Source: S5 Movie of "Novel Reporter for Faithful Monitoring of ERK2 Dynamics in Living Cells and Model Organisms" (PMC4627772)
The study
The authors build a construct, ERK2-LOC, that makes eGFP-tagged ERK2 and its partner MEK1 from one message, separated by a T2A peptide. They examine where the tagged ERK2 sits in cultured cells and in Xenopus laevis embryos.

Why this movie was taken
It is part of the test of the reporter at later developmental stages. It shows a whole living stage 38 tadpole, head to the left. Embryos were injected at the one-cell stage with mRNA for the Xenopus version, xMEK1-2A-eGFP-xERK2 (xERK2-LOC). Green is eGFP-xERK2; MEK1 carries no fluorescent tag. The paper notes that embryo and yolk are autofluorescent, and shows this in red in its related figure. There is a single view in the first and last frames. Frame interval and scale are not given, and it is not stated whether the frames are successive times, focal planes or changes of view.

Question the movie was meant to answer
Where in the tadpole is tagged ERK2 found, and, where cells can be resolved, how is it distributed between nucleus and cytoplasm?

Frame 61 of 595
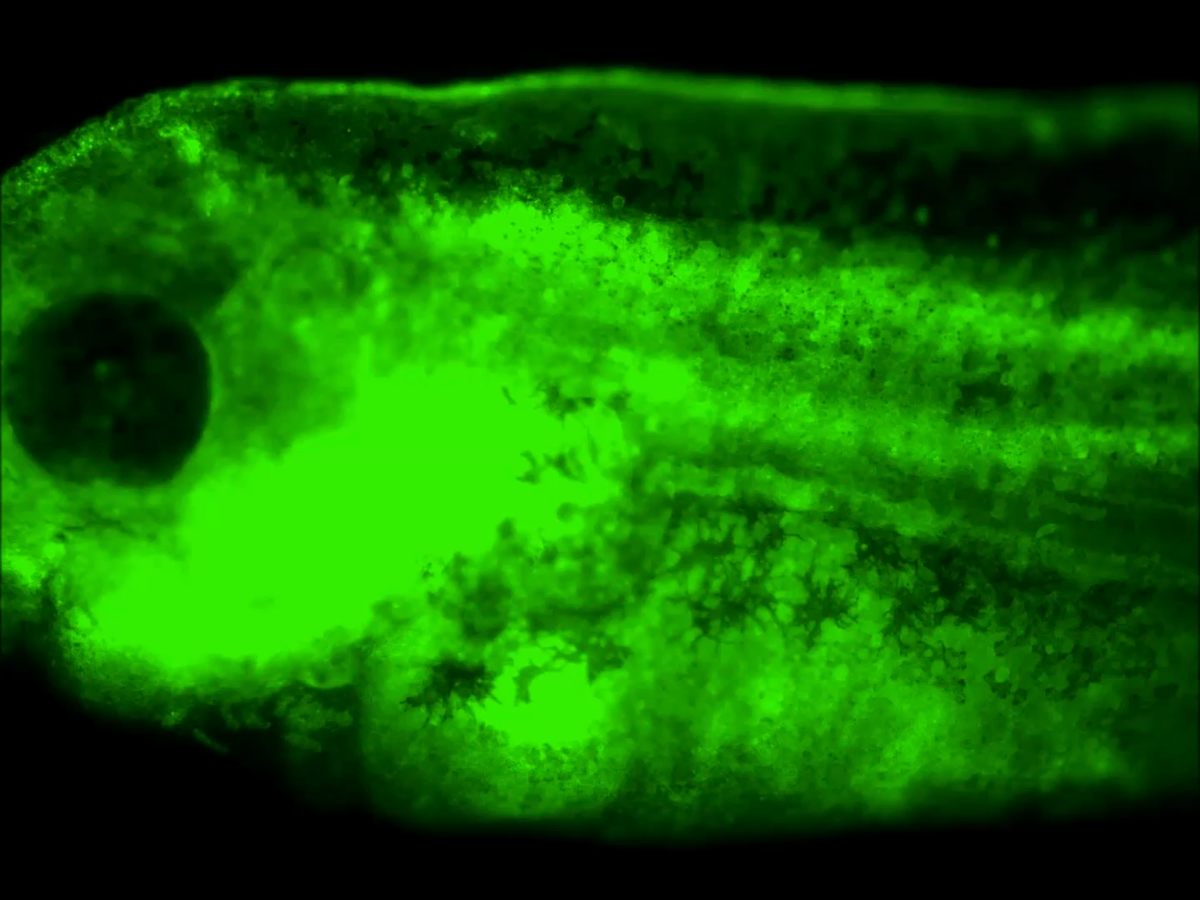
The animal is a living stage 38 tadpole in which organs are taking shape, and ERK2 relays growth-factor signals in many of its tissues. From other work, MEK1 helps hold resting ERK2 in the cytoplasm; once MEK1 phosphorylates it, ERK2 can detach and enter nuclei. The injected mRNA supplies both proteins together so that surplus ERK2 does not drift into nuclei for lack of its anchor. The test is whether cells descended from the injected egg still carry readable eGFP-xERK2.

Signal now extends through head, trunk and belly. It is strongest in the pharyngeal and branchial region behind and below the eye, where it saturates, and in a patch of the yolk-rich belly; bands also follow the axial tissues of the trunk. Yolk autofluorescence probably adds to the belly signal, so brightness there is not a measure of ERK2. The eye is dark, probably because retinal pigment masks it, and branched melanophores shade the flank. Faint folded tissue beneath the pharynx, just ahead of the belly, lies where the heart should be, though one frame cannot show beating. Nuclei cannot be told from cytoplasm here, so ERK2's activity state remains open.

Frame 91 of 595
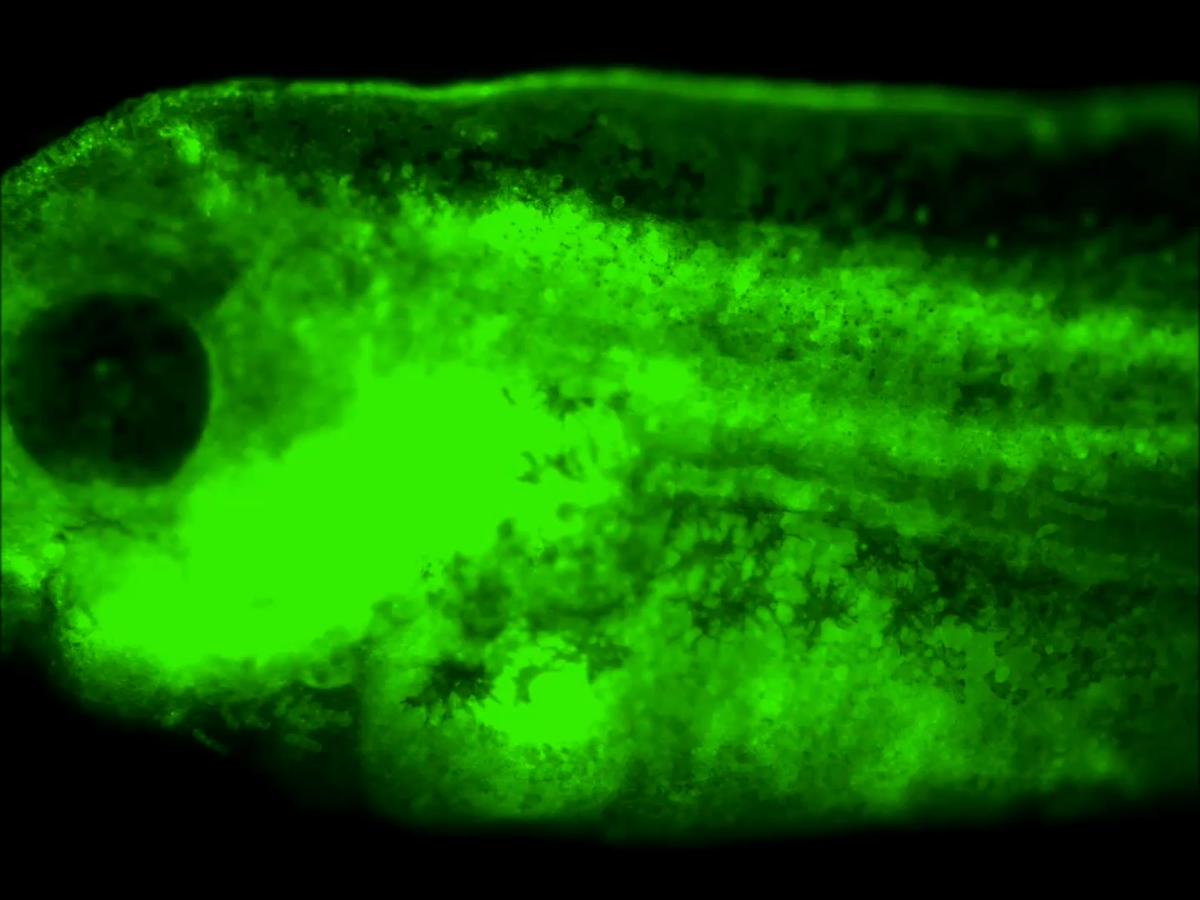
The heart is probably beating. Beneath the pharynx, just ahead of the belly, the rear of a soft rounded glow has dimmed while the tissue just in front of it has brightened, so its once distinct front edge has softened and moved toward the head by less than a tenth of the eye's width. Eye, trunk, gut and melanophores hold still and equally sharp. Paired loss and gain in one small place argues against bleaching, a refocus or a whole-body shift, and fits a chamber changing size, rocking or turning within the pericardial cavity. From other work, hearts of *X. tropicalis* are looped and begin contracting at about stage 35, and beat strongly by stage 37 [PMC2786259], so a working heart is expected here. These samples do not show a full cycle, so filling and ejection cannot be assigned.

The faint folded strands keep their places, so they probably lie in the overlying body wall or pericardium; the moving glow behind them is the better candidate for the heart my earlier note placed there. Its dim signal could be tagged ERK2 in heart tissue, autofluorescence or scatter from the pharynx. Elsewhere, eGFP-xERK2 distribution is unchanged, and nuclei remain unresolved.

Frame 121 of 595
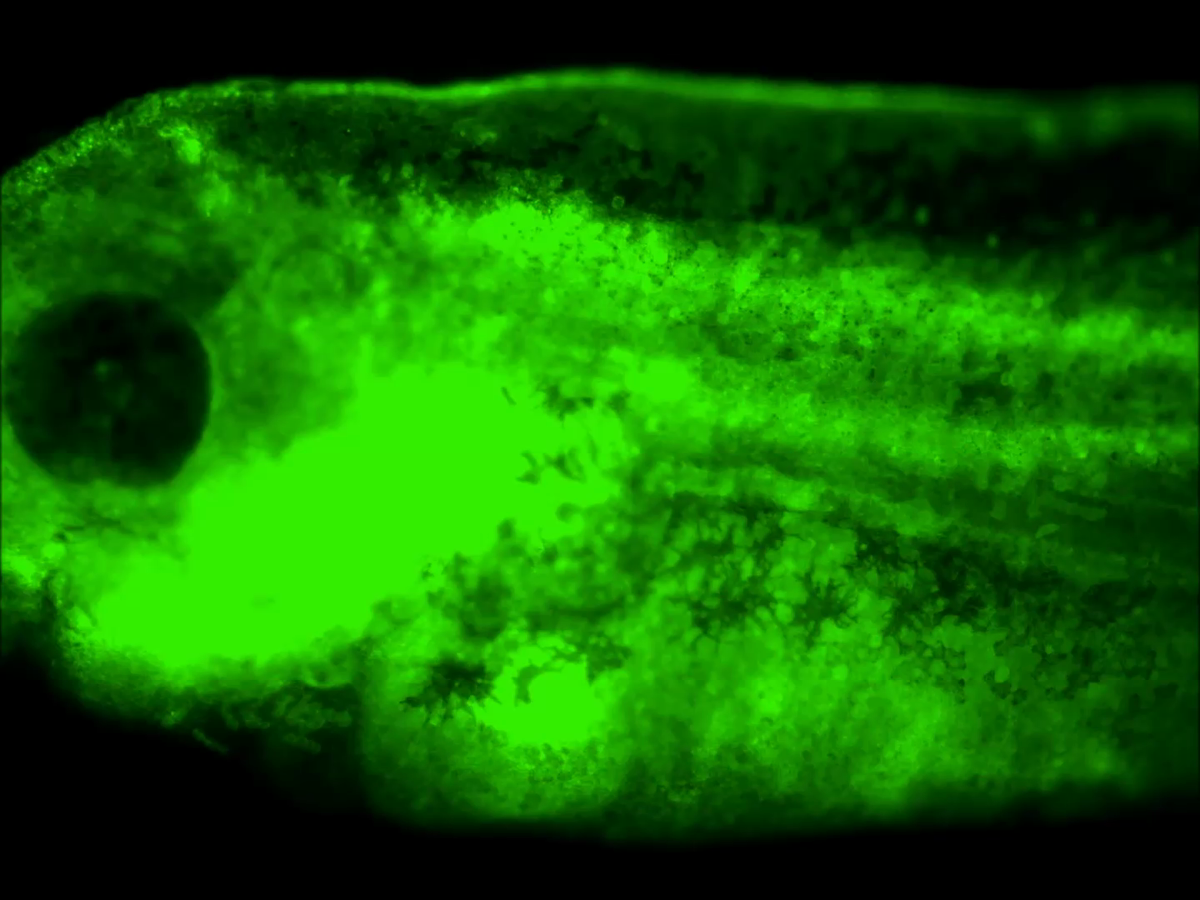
The heart is probably still beating. Beneath the pharynx, the front part of the soft glow first dims and then brightens again, a local change that reverses, as a chamber repeatedly changing shape or depth would give. By the end, the glow behind it, toward the belly, has dimmed further, and a faint rounded front edge lies slightly nearer the head than before. The belly wall and melanophores hold still, so bleaching or a drift of the whole animal would not explain this. Cardiac muscle would be driving it by rhythmic contraction, but the phase is not readable here, and without a known frame interval neither is the rate.

The overlying strands again stay put, consistent with body wall or pericardium. The eGFP-xERK2 pattern in the pharyngeal region, trunk and belly has not visibly changed, so the glow's changes are better explained by tissue motion than by ERK2 redistributing. Nuclei remain unresolved.

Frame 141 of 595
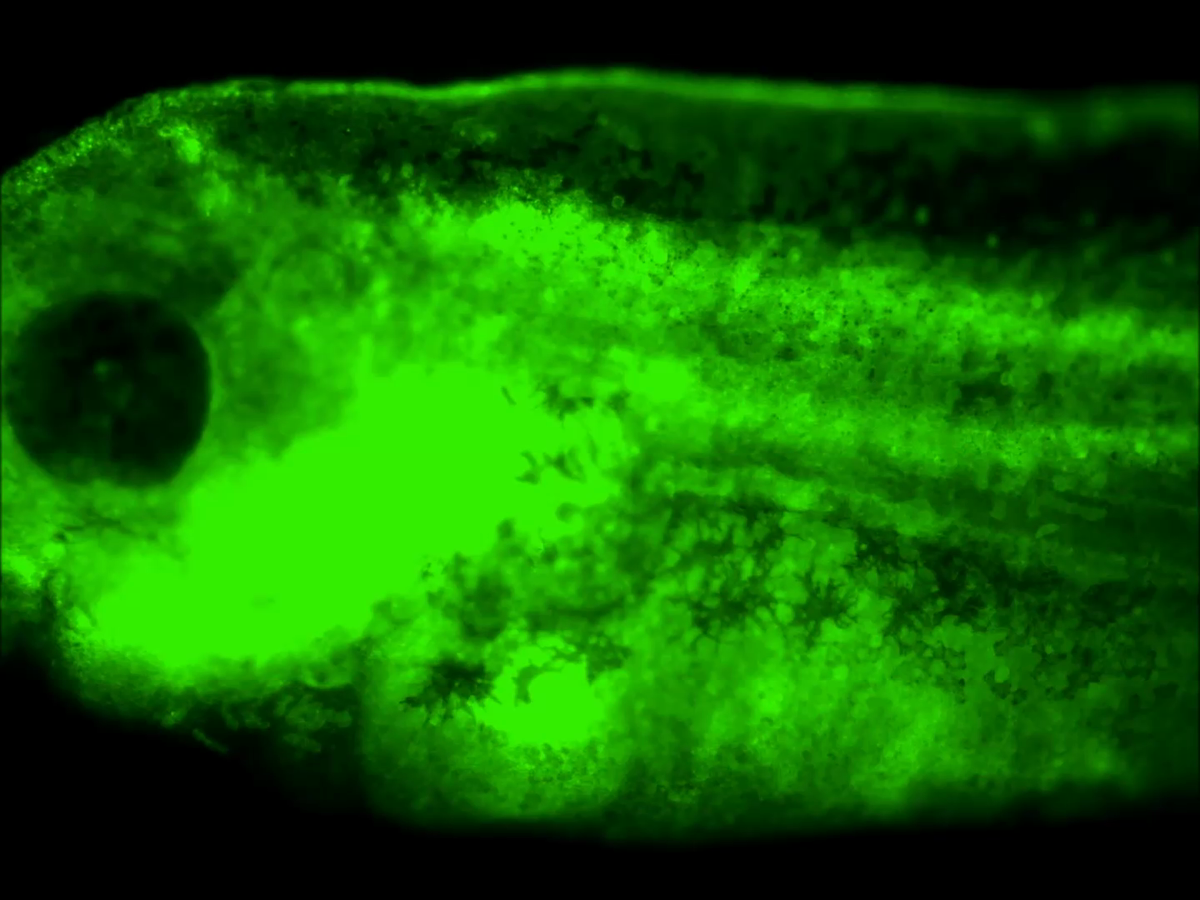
The heart is probably at another point in its beat. Beneath the pharynx, the soft glow's faint front edge now lies slightly nearer the belly, and the tissue among the middle folded strands is a little brighter, while the lower strand, belly wall, eye and melanophores hold still. A chamber that shortens or turns as its muscle contracts would move signal within the pericardial cavity this way. The change is small, and filling at a different depth could look similar, so I cannot call it systole.

The strands keep their places, but the change in brightness among them suggests that moving tissue lies directly behind; they may be thin body wall or pericardium over the heart, as noted before.

The eGFP-xERK2 pattern is unchanged in the pharyngeal region, trunk and belly, so nothing here points to ERK2 changing location. Nuclei are still unresolved.

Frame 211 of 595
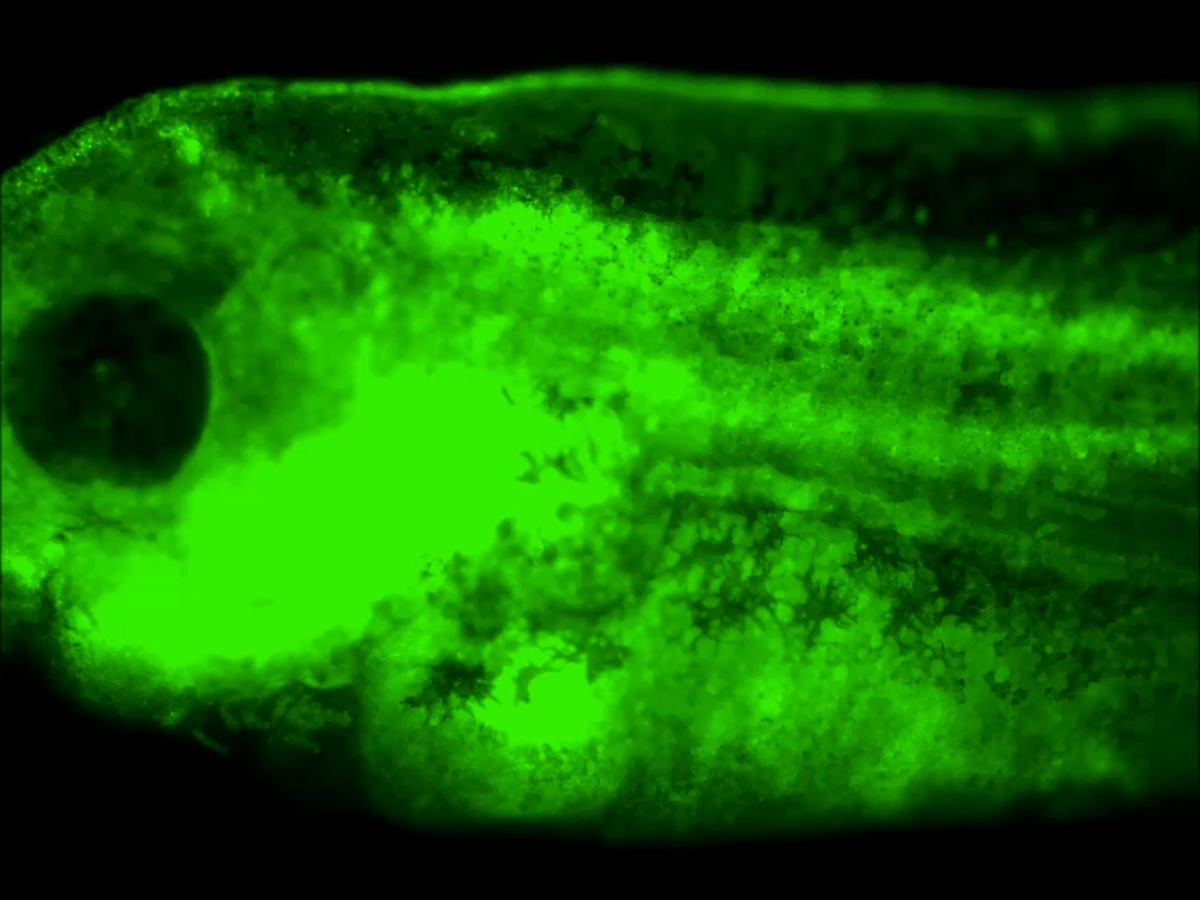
The heart is probably still cycling. Beneath the pharynx, the front part of the soft glow brightens, dims and brightens again during this interval, and its faint front edge ends slightly nearer the head than before, with the glow behind it dimmer. The eye, belly wall and melanophores hold still. This back-and-forth is what a looped heart would show if it alternately shortened and relaxed, or rocked, inside the pericardial cavity. Which phase this is cannot be read, because filling and twisting could both move the edge forward.

The forward and middle strands keep their outlines. The middle ones look different only because the moving glow behind them changes the brightness between them, so they remain best placed in thin body wall or pericardium lying over the heart.

eGFP-xERK2 distribution in the pharyngeal region, trunk and belly has not visibly changed, which again points to mechanical motion rather than kinase redistribution. Nuclei remain unresolved, so nuclear entry cannot be judged.

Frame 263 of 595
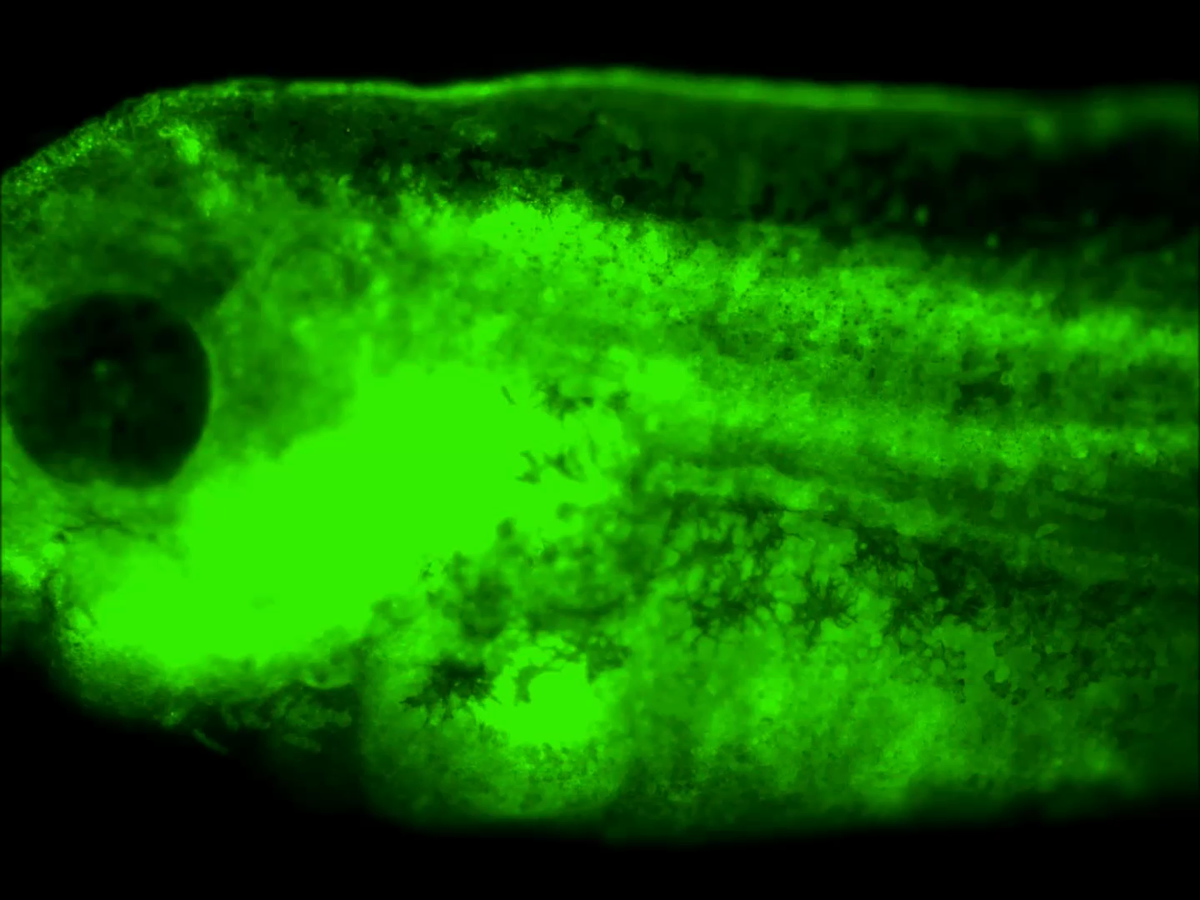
The heart is probably still beating beneath strands that do not move with it. The front part of the glow under the pharynx dims and then recovers, while the part toward the belly brightens, dims and brightens again, ending clearly brighter than before. That stronger glow fills in the dark gaps among the middle strands, so they look like one continuous patch although each keeps its place and outline. The forward and outermost strands, the curved edge under the pharynx and the belly wall also hold still, so the change is local and lies deeper than the strands.

Myocardium and blood shifting within the pericardial cavity would brighten and dim neighbouring parts at different moments like this. A turn of the looped tube through the depth of focus could do the same, so I cannot name the phase.

The moving glow may include eGFP-xERK2 in cardiac tissue, though autofluorescence and scattered light from the pharynx are not excluded. Elsewhere the pattern is unchanged and nuclei remain unresolved.

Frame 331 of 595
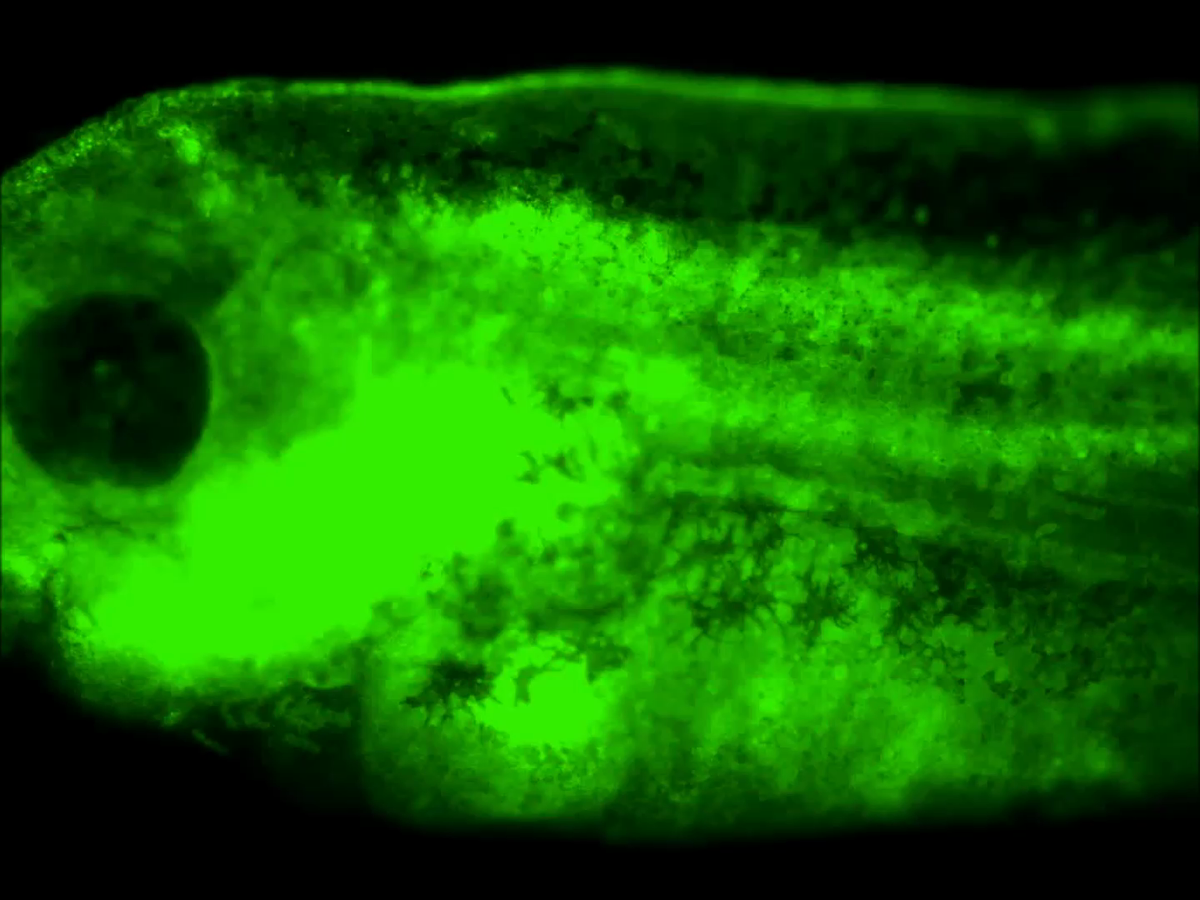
The heart is probably repeating its beat, because the glow goes through much the same changes in the same order as it did over the previous interval. Beneath the pharynx, the part toward the belly dims, then the part nearer the head dims, then the belly side brightens, and then it dims while the head side brightens again. The eye, belly wall and melanophores hold still. A return to similar states in the same order is what rhythmic contraction of cardiac muscle would give, and drift or a single change of depth would not. How many beats separate the two runs is unknown, so no rate follows.

The middle strands look separate again, with dark gaps between them, because the glow behind them has dimmed; they and the forward strand keep their places and outlines. They probably belong to the tissue over the heart, not to its wall.

Around them, the eGFP-xERK2 pattern in the pharyngeal region, trunk and belly is steady. The local changes therefore more likely reflect motion than kinase relocation, and nuclei remain unresolved.

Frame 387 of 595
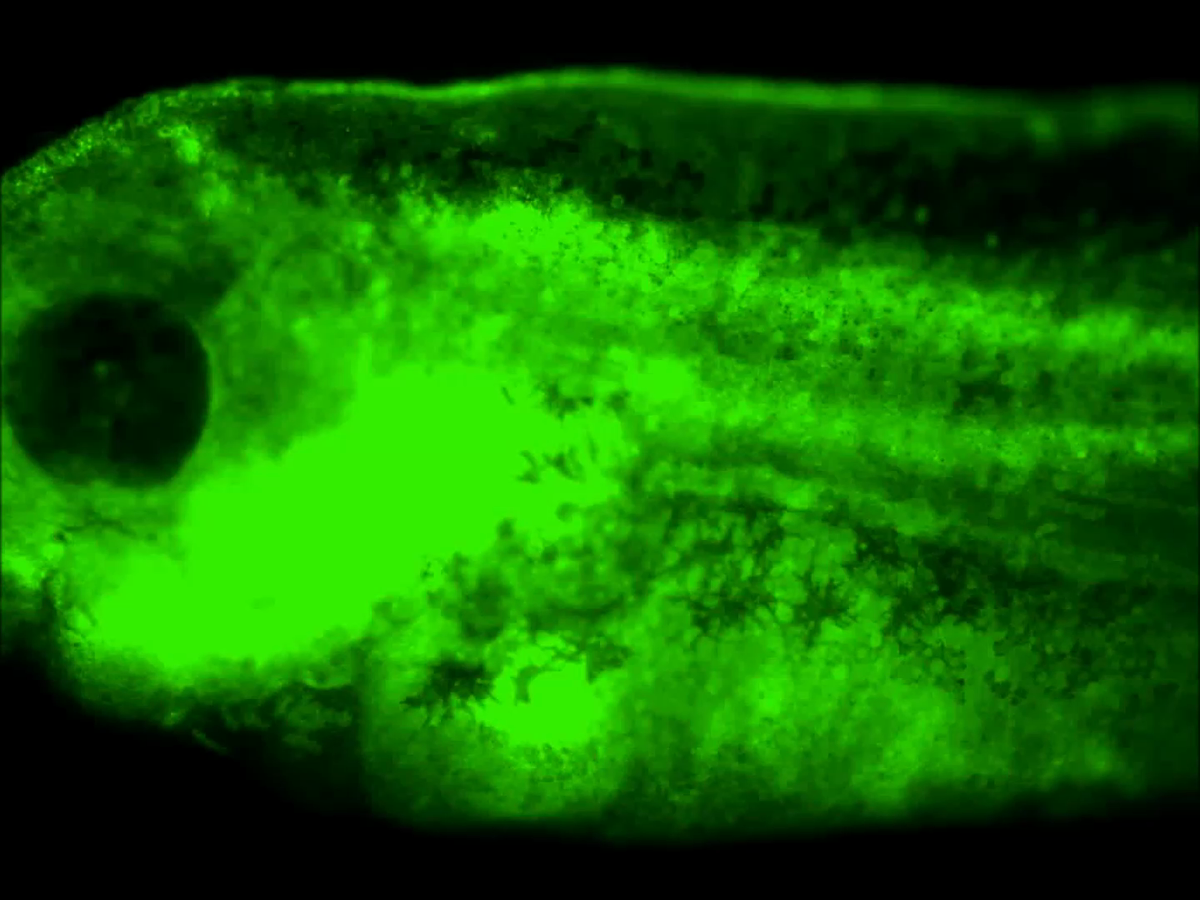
The heart is probably at another point in its cycle, with its glow now stronger toward the belly. Beneath the pharynx, the part nearer the head brightens and then dims below where it started, while the part behind it gains. The two parts again change in opposite directions, so the signal seems to swing along the head-to-belly axis. A chamber shortening, filling or rocking inside the pericardial cavity would all do this, so I still cannot call it contraction.

The brighter background fills the gaps among the middle strands and makes them look merged. The strands themselves stay in place, and so does the curved edge under the pharynx, which probably belongs to the pericardial lining or the pharyngeal floor; its identity is a guess. The outermost strand and belly wall also stay put.

eGFP-xERK2 keeps the same tissue pattern, with no sign of relocation, and nuclei remain unresolved.

